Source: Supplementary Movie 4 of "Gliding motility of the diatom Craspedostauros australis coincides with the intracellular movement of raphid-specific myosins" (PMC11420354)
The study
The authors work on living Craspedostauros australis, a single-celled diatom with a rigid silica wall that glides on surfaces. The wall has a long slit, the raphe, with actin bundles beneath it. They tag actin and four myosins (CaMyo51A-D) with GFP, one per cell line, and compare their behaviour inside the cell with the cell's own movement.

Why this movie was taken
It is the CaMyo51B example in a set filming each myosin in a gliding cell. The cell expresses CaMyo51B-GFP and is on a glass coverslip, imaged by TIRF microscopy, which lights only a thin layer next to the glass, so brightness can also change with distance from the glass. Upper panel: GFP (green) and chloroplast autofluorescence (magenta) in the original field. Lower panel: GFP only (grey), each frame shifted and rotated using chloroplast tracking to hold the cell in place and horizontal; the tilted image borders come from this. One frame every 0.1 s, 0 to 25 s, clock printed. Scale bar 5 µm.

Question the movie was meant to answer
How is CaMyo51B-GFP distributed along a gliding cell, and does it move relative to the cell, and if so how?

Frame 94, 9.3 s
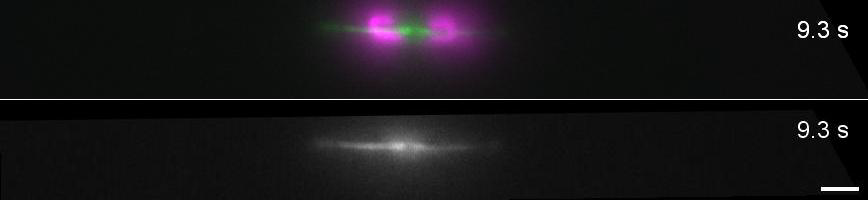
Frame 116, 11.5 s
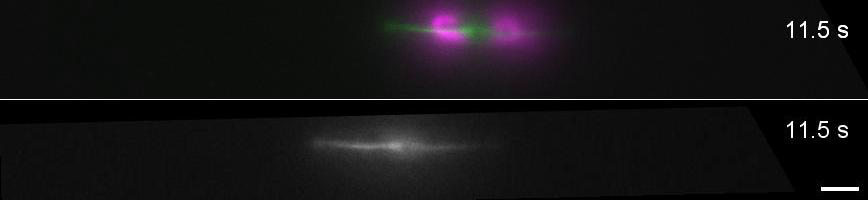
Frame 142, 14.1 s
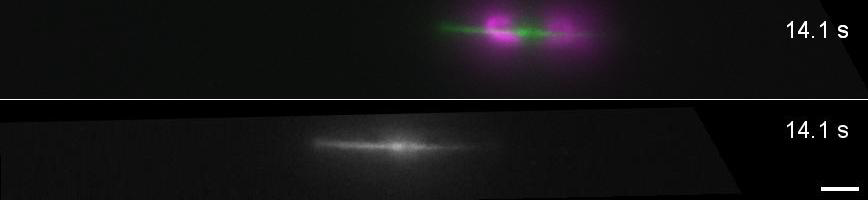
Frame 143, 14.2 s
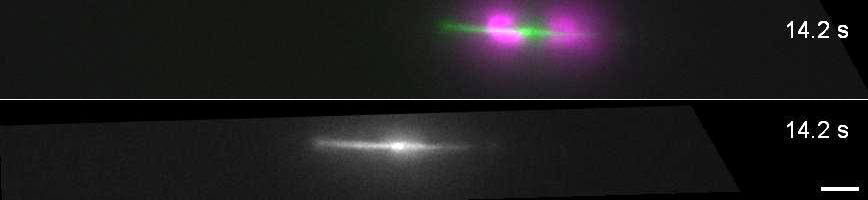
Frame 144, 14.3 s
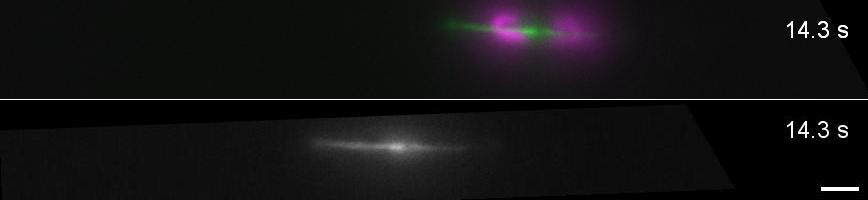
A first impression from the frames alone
Part of CaMyo51B runs rearward at gliding speed and follows the cell's speed changes. Seen (notes and frames): streaks on the line move toward the trailing tip at about the cell's own speed, so they stay nearly still over the glass, and they slow and quicken with the cell. Inference: this population is mechanically coupled to something held to the substrate, as the established pulling model predicts. It could instead be cargo of another motor. Coupling through both slow and fast phases is more telling than rearward movement alone, because a motor walking unloaded at its own pace should not follow cell speed.

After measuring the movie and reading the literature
Some diatom myosin may stay put over glass
In four of four movies of gliding diatoms, the commonest speed of moving patches of one myosin was within 0.4 µm/s of stationary over the glass, although the paper reports only mean speeds above the cell's; a fixed light pattern is not fully excluded.

The decisive tests cannot be run on this material: no motor-dead line, obstacle-held cell or uniform-GFP cell was filmed, and the CaMyo51A control was too noisy. The cause therefore stays open, and one control speaks partly against the reading.

The adhesion model of diatom gliding predicts that a myosin pulling on the substrate should stand still over the glass while the cell slides past. The paper states this, then reports that CaMyo51B always moved faster than the cell, 5.7 against 2.5 µm/s on average, and infers mechanical compliance. The first reader saw streaks moving at gliding speed.

The pixels bear this out, with limits. In frames 94-210, streaks under the central half had median lab velocities within 0.15 µm/s of zero and followed cell speed; those in the outer leading half ran about 2 µm/s faster than the cell; the trailing tip did not follow. So 'both halves' is too broad. Synthetic constant-speed streaks fail the following test, while glass-fixed ones and mixtures pass.

The lab-velocity mode is near zero in 4 of 4 CaMyo51B movies, with mean cell speeds of 1.1 to 4.1 µm/s. It is sharper than in the cell frame in 3 of 4; the reversing cell shows neither this nor a correlation before it turns.

The serious rival is fixed light. GFP-actin also passes the time-shift test, with its mode at +0.5 µm/s, and carries a weak, persistent glass-fixed term, so that test is not specific. Specificity rests on strength and decay: the CaMyo51B term is three to nine times actin's at 0.8 s in 4 of 4 movies, and off-axis light lacks it in the one movie tested. It fades by 2.4 s in 2 of 4; about half persists in Movies 11 and 12, as fixed light would. I give optics 0.25-0.3 as main cause.

The paper took one orientation value per region of 5-15 s. A coarse Fourier estimate here gives 4.1 and 5.3 µm/s, so pooling may hide the slow class; I did not show that it explains the full published excess. Fig 3b shows several slopes without comment.

Substrate coupling is inferred; passive tethering fits as well. The nearest opened precedent outside diatoms is Chlamydomonas, where surface-held IFT trains pause while the cell glides towards them. What is left as new is a near-stationary CaMyo51B class beside a faster one. Individual tracking in the deposited raw data and a uniform-GFP control would settle it.

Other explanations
1. Fixed TIRF interference or camera pattern. For: would sit at exactly zero lab velocity; the authors mention interference patterns; GFP-actin has a persistent glass-fixed term, 0.24, 0.19, 0.18 x10^-4 at 0.8, 1.6, 2.4 s, and passes the time-shift test; CaMyo51B terms at 2.4 s are 0.10 (main), 0.13 (Movie 10), 0.34 (11), 0.68 (12), so in 11 and 12 half remains; in the main movie's inner leading half about 1.0 of 2.4 grey-level² remains at 3 s. The raw upper panel shows glass-fixed-looking stripes, about 15 px apart, off axis and in the chloroplast channel; codec blocks possible, cause not established. Against: CaMyo51B terms at 0.8 s are 1.13, 2.24, 0.68, 1.42; fading in main and Movie 10; off-axis lines of the lower panel lack it (mid-cell 3.57 on axis, 0.06 at 8 px, about 1.4 expected if multiplicative; tested in 1 of 4 movies, and the halo is out of focus). Likelihood as main cause: 0.25-0.3.
2. Constant-speed motors whose mean equals cell speed. Against: time-shift nulls and synthetic streaks. 0.05.
3. Registration error. Against: 0.46 px jitter, while speed changes shift streaks >15 px. <0.05.
4. Passive passenger on adhesive strands or membrane held to the glass. Not excluded: 0.3.
5. The paper's view, all spots faster than the cell with compliance. True of ROI means; does not fit the zero mode.

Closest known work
Nearest opened: PMC11420354 (source): rearward CaMyo51B movement coinciding with start, stop and reversal. Left as new: a class with near-zero lab velocity beside a faster one, and speed following within continuous gliding. PMC3679542 (opened passages): Chlamydomonas IFT trains pause by surface adhesion and the cell glides towards them; same logic, different motor and organism. PMC13056149 (opened passages): C. australis substrate contact over short, switching raphe segments; no myosin speeds in the passages read. PMC4014417, PMC3858216 (title/abstract only): Myxococcus motors coupled to substrate. PMC11962607, PMC10547550 (abstracts only): diatom gliding without imaged myosin. 6 searches found no report of substrate-stationary diatom myosin.

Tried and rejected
A two-parameter fit (v = a x cell speed + b) gave a ridge that could not separate a from b. Early-late comparison of glass-fixed texture in the raw upper panel was uninformative because static cell structure dominates. Upper-panel registration after about 19 s was corrupted by the clock and replaced. CaMyo51A too noisy as a control. Lag and residual slip at 0.1 s resolution not measurable with 1.3 s windows. A faint off-axis spot that looks glass-fixed at 14-19 s was seen but not measured. An earlier draft claim that the paper's 2.3-fold excess is largely a mixture average was dropped: mixing was not shown to reproduce 5.7 µm/s.

